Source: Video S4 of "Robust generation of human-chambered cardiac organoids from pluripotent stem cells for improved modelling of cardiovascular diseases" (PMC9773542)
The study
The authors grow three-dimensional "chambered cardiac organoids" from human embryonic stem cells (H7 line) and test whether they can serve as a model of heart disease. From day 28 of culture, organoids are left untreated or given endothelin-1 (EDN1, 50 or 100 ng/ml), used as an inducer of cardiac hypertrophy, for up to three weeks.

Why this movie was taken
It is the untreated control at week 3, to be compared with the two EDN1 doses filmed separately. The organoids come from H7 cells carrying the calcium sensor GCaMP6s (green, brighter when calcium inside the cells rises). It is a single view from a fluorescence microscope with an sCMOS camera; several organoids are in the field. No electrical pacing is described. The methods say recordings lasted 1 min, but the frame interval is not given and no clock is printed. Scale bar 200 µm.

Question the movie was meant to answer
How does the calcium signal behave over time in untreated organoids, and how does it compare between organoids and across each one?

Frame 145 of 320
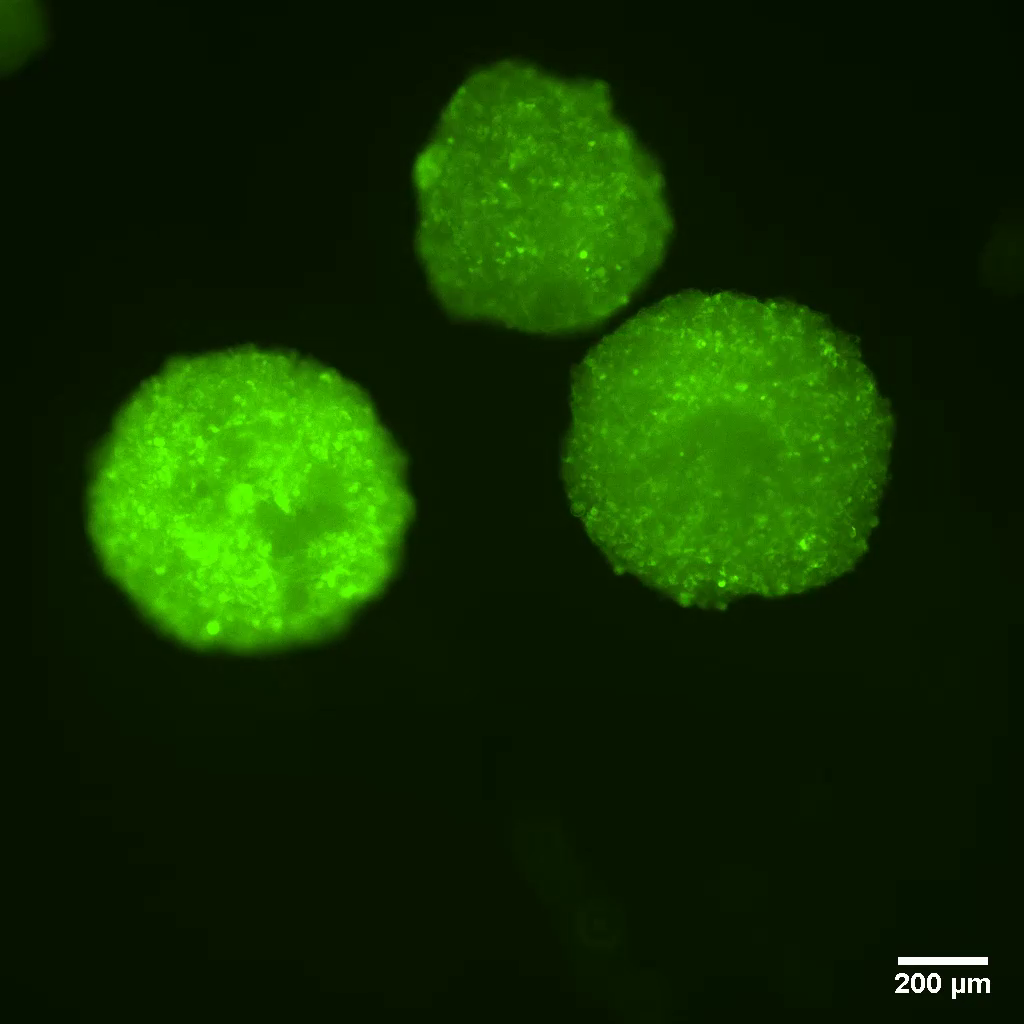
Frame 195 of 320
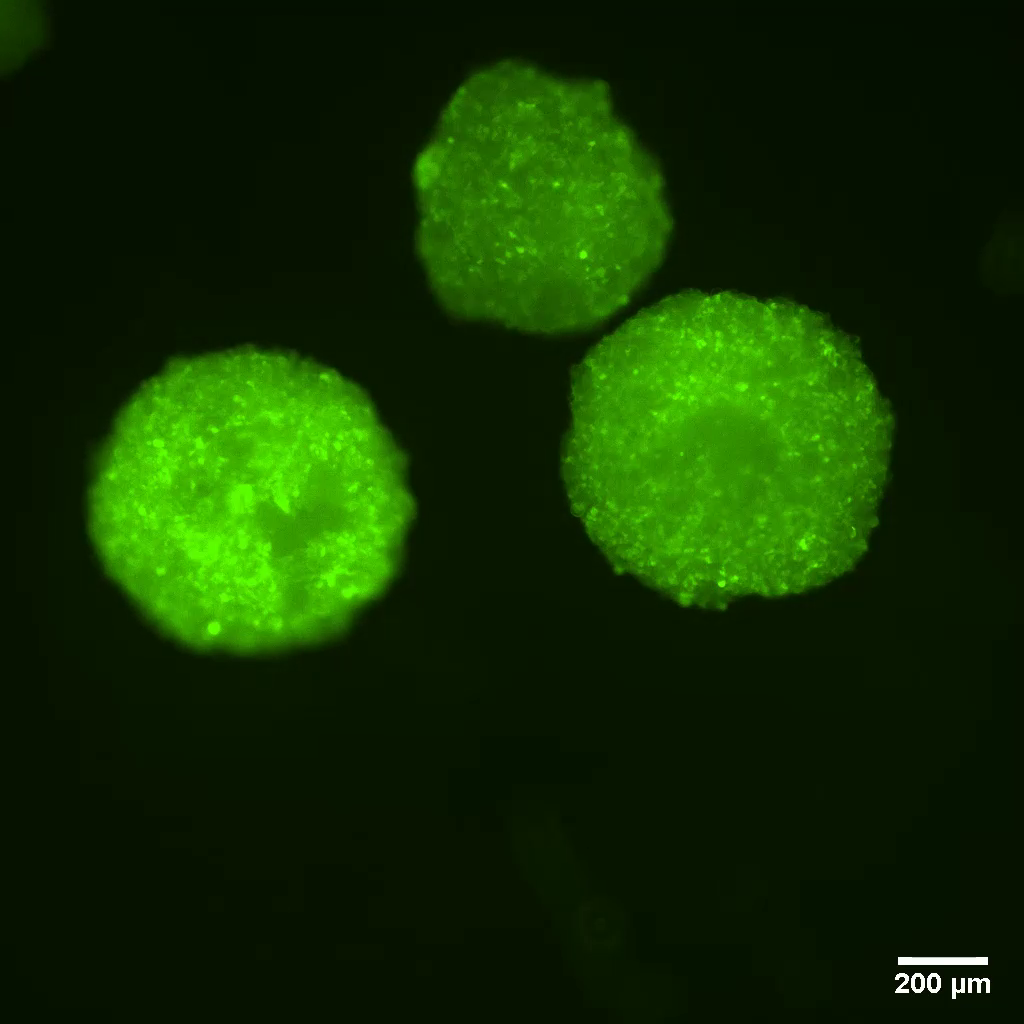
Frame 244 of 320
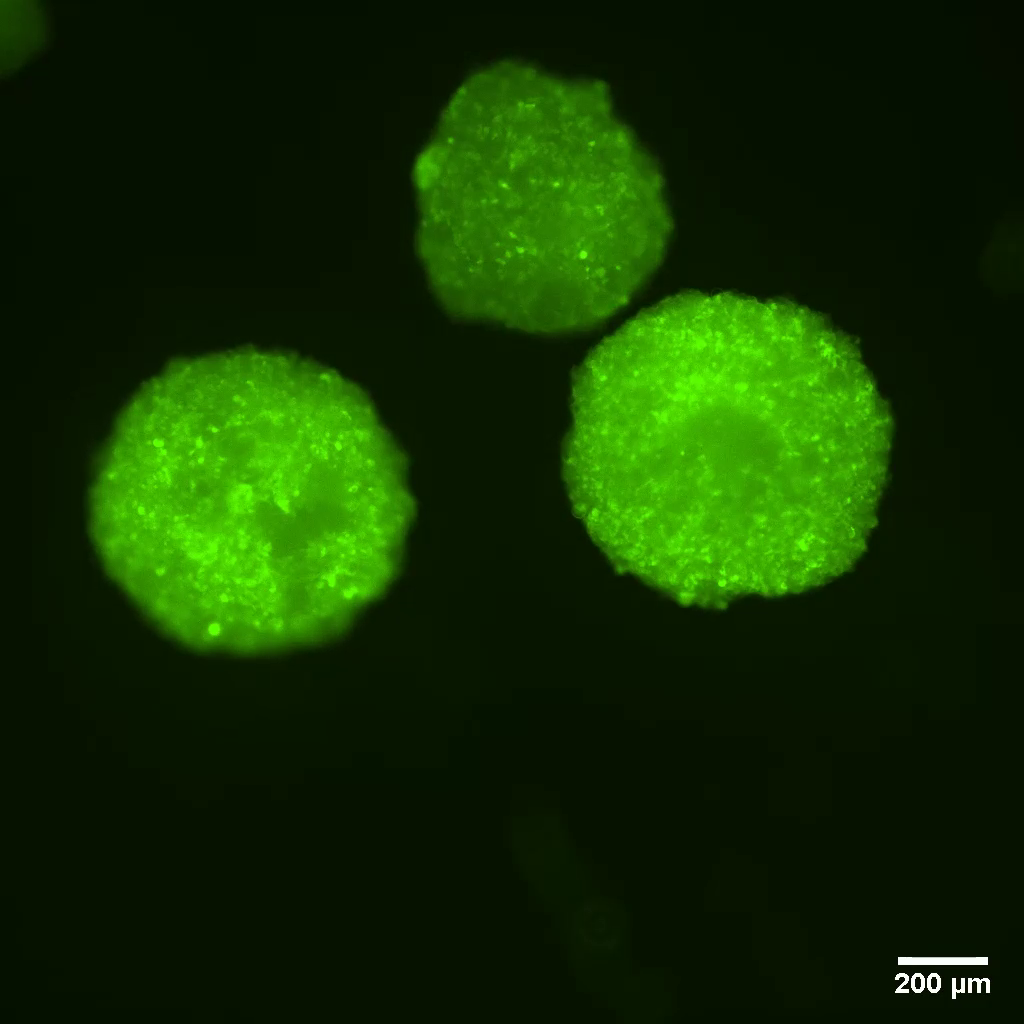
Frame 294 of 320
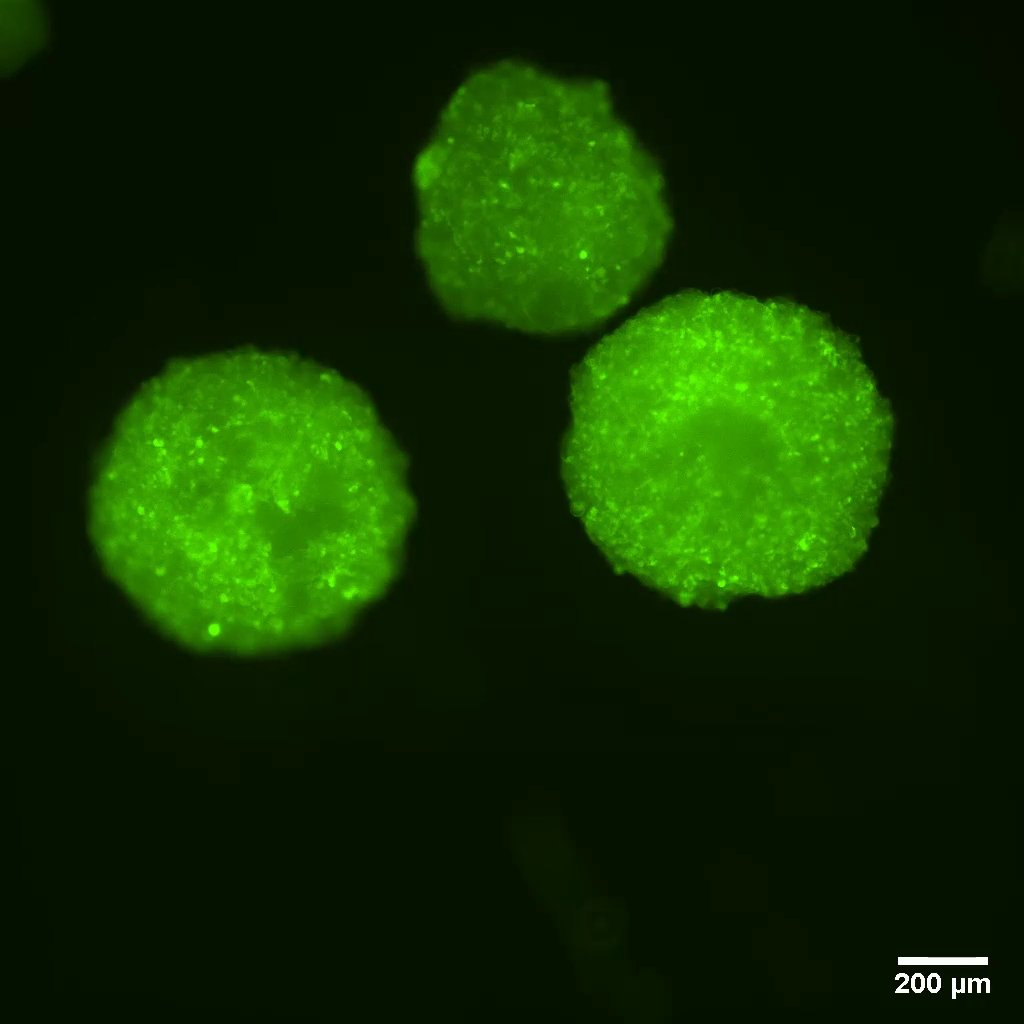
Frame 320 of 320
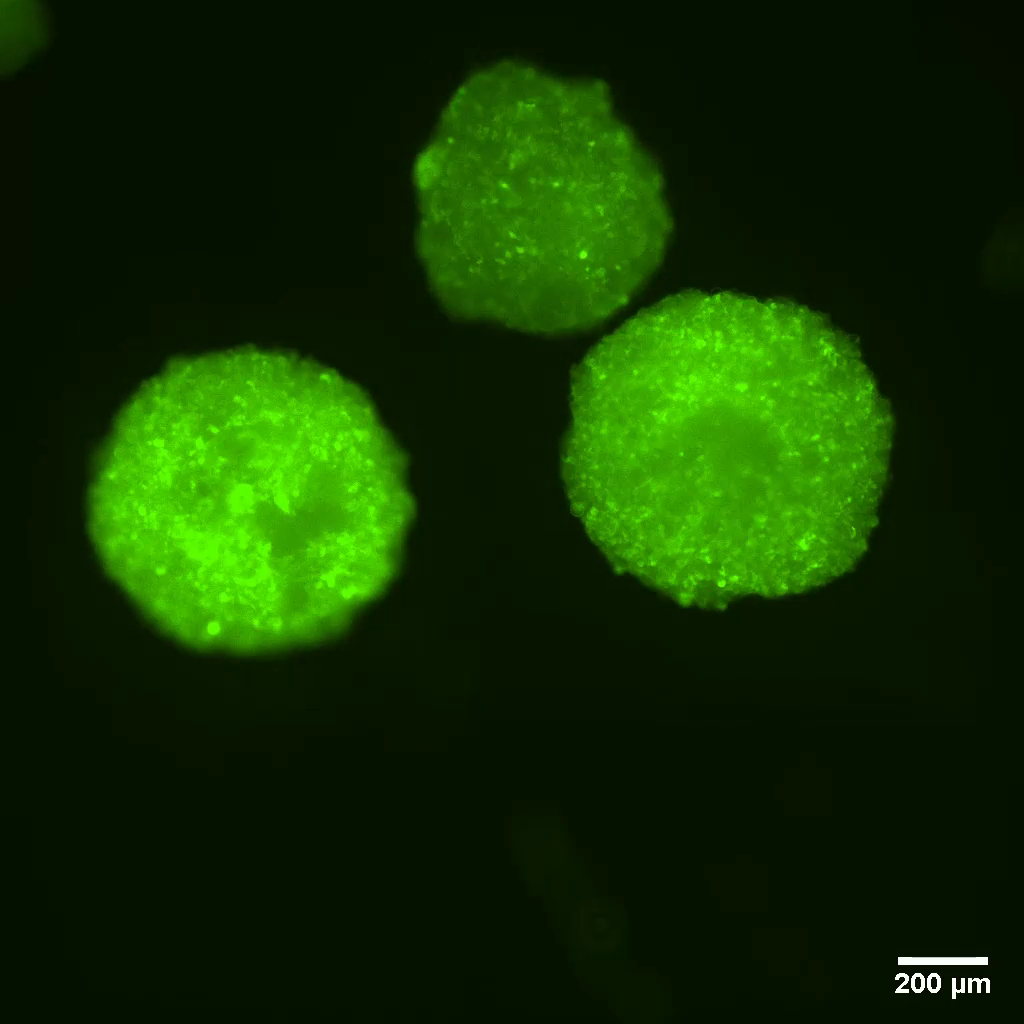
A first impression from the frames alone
Beat intervals fall into steps near 11, 14 and 17 frames, as if a hidden faster clock were only sometimes expressed. Noted onsets give mostly 11-frame intervals up to frame 131 (one near 14), then 17, 14, 11, 11, 14, 14, 14, 17, 14, 17, 11, 15, 11, 15. The groups are about 3 frames apart, close to 4, 5 and 6 units of roughly 2.8 frames. Random pacemaker jitter should spread intervals smoothly. Steps could mean a fast pacemaker region whose excitation reaches the bulk tissue only on some cycles (exit block), or a noisy oscillator that can fire only at certain phases. The hidden clock is a guess: onsets are read to about one frame and the beats are few.

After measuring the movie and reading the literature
One heart organoid's pauses come in steps
In one untreated human heart organoid out of seven filmed for calcium, the waits between beats fell into three separate lengths about 0.3 seconds apart (assuming ten frames per second) instead of spreading smoothly, and what sets the steps was not seen.

The mechanism is untested: the movie is too slow and short to show what starts each beat, and a search for a fast rhythm gave no clear result. What is seen is a stepped pattern in one organoid out of seven imaged for calcium.

Three untreated organoids beat independently. The upper beats about every 24.5 frames and the left about every 16, each with one narrow range. The larger organoid of the close pair beats almost only every 11 frames until frame 131, then becomes irregular. Its 24 intervals group at 11.2, 14.2 and 17.1 frames. Three groups are preferred over one or two (BIC 73 against 107 and 106), and the 13 later intervals are more evenly stepped than smooth samples (p=0.0004). Frame timing is an unlikely cause, because neighbours in the same frames show no steps. A dropped frame at 24/25 would move one early interval to 12.4, between groups. The longest group has three members, and a tight short group with a smooth tail is not clearly rejected (p=0.053; 0.16 and 0.38 on the onset grid).

The first reader guessed a hidden fast clock expressed on some cycles. Evidence is divided. Over the whole record, onsets behave as if each beat restarts the timing, and shuffled intervals make an equal grid; the step of 2.98 frames just fails to fit four times into the base (3.52-3.98). Yet the first twelve beats keep a tight grid. Organoid-wide decays contain no ripple, though an injected 0.5% ripple is recovered. Small blocks give hints at 2.82 and 2.81 frames, at 0.1-0.2%, but they are not stable across analysis settings. Activation maps after short and long waits agree (0.93), with variable single-beat directions. Driving by neighbours is not seen.

I prefer a diastolic oscillation reset by each beat (about 40%) over exit block from a fast source (30%); the two are not cleanly separated.

The pattern was absent from the three other movies opened. The paper plots per-organoid means and a regular control trace, so it is unreported there. The nearest paper opened measures phase resetting in driven human spheroids; untreated human stem-cell cardiomyocytes mostly vary smoothly. What is left as new is a spontaneous sub-beat step in one undriven organoid: a new case of a known kind.

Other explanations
1. Hidden fast pacemaker or small re-entry circuit with 4:1, 5:1, 6:1 exit block (first reader), about 30%. FOR: onset concentration at T=2.8 beats lognormal (0/1000); tight early grid; some local hints at the right period: one 16-pixel block has its highest fit over all periods at exactly 2.82 (R2 0.42), and in one of five analysis settings the best block peaks at 2.81 (0.161; 95th percentile elsewhere 0.109). AGAINST: in the other four settings 2.82 is not the best period, and the best block moves between settings; amplitude only 0.1-0.2%; no phase memory over the whole record.
2. Competing initiation sites or routes, about 12%. FOR: fitted gradient direction varies between beats (-5 to -112 degrees) and two beat maps correlate only about 0.7 with the mean; an early patch leads less after long waits. AGAINST: class maps correlate at 0.93; equal spacing would be accidental.
3. Chance, with a tight short group and a smooth irregular tail, about 13%. FOR: p=0.053 and 0.16-0.38; three intervals in the last group. AGAINST: BIC and post-131 test.
4. Driving by neighbours, about 3%. Beat phases: upper R=0.01, left p=0.37; interval length against phase p 0.15-0.99.
5. Timing or reading artefact, about 2%. Neighbours in the same frames show no steps; the known dropped frame precedes nearly all long intervals.

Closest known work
Nearest opened: PMC12900431 (passages): hiPSC-cardiomyocyte spheroids, phase resetting by light pulses, N:M locking, modulated-parasystole model. Same: human spheroids, reset oscillators giving complex intervals. Differs: external drive. What is left as new: a spontaneous pattern with steps of about a quarter of a beat in one undriven organoid.
PMC6773847 (passages): beat-rate variability of untreated hESC/hiPSC cardiomyocytes, mostly ellipsoid Poincare plots; same preparation class, mostly smooth variability.
PMC8178324 (passages): intervals and CV of hES clusters; no steps in the passages read.
PMC13174630 (passages): rabbit sinus-node cells, subthreshold signals, noise and pauses; same mechanism family, no equal-step groups in the passages read.
PMC4337365 (passages): review of pacemaker dysrhythmia.
PMC4722014 (not opened, search summary): clinical ectopic tachycardia with Mobitz II exit block, longer interval twice the shorter.
Exit block and skipped beats as textbook ideas are from memory. The searches found no report of sub-beat steps in a cardiac organoid; they cover only open-access titles and abstracts.

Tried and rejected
- Residual spectrum: a sharp 2.82-frame peak in the larger organoid. Not accepted, because beats lie near that grid and residuals are onset-locked with edge motion.
- Decay-only ripple: absent organoid-wide; local hints at 2.82 and 2.81 (one of five settings) are unstable across settings, so unresolved rather than excluded.
- Rise at expected missed firing times: inconclusive, some windows overlap the next upstroke.
- Early patch near y376, x696: slow changes before some late beats, no ripple.
- Neighbour entrainment: none found.
- Persistent free-running grid: not preferred over reset, though early beats are tight.

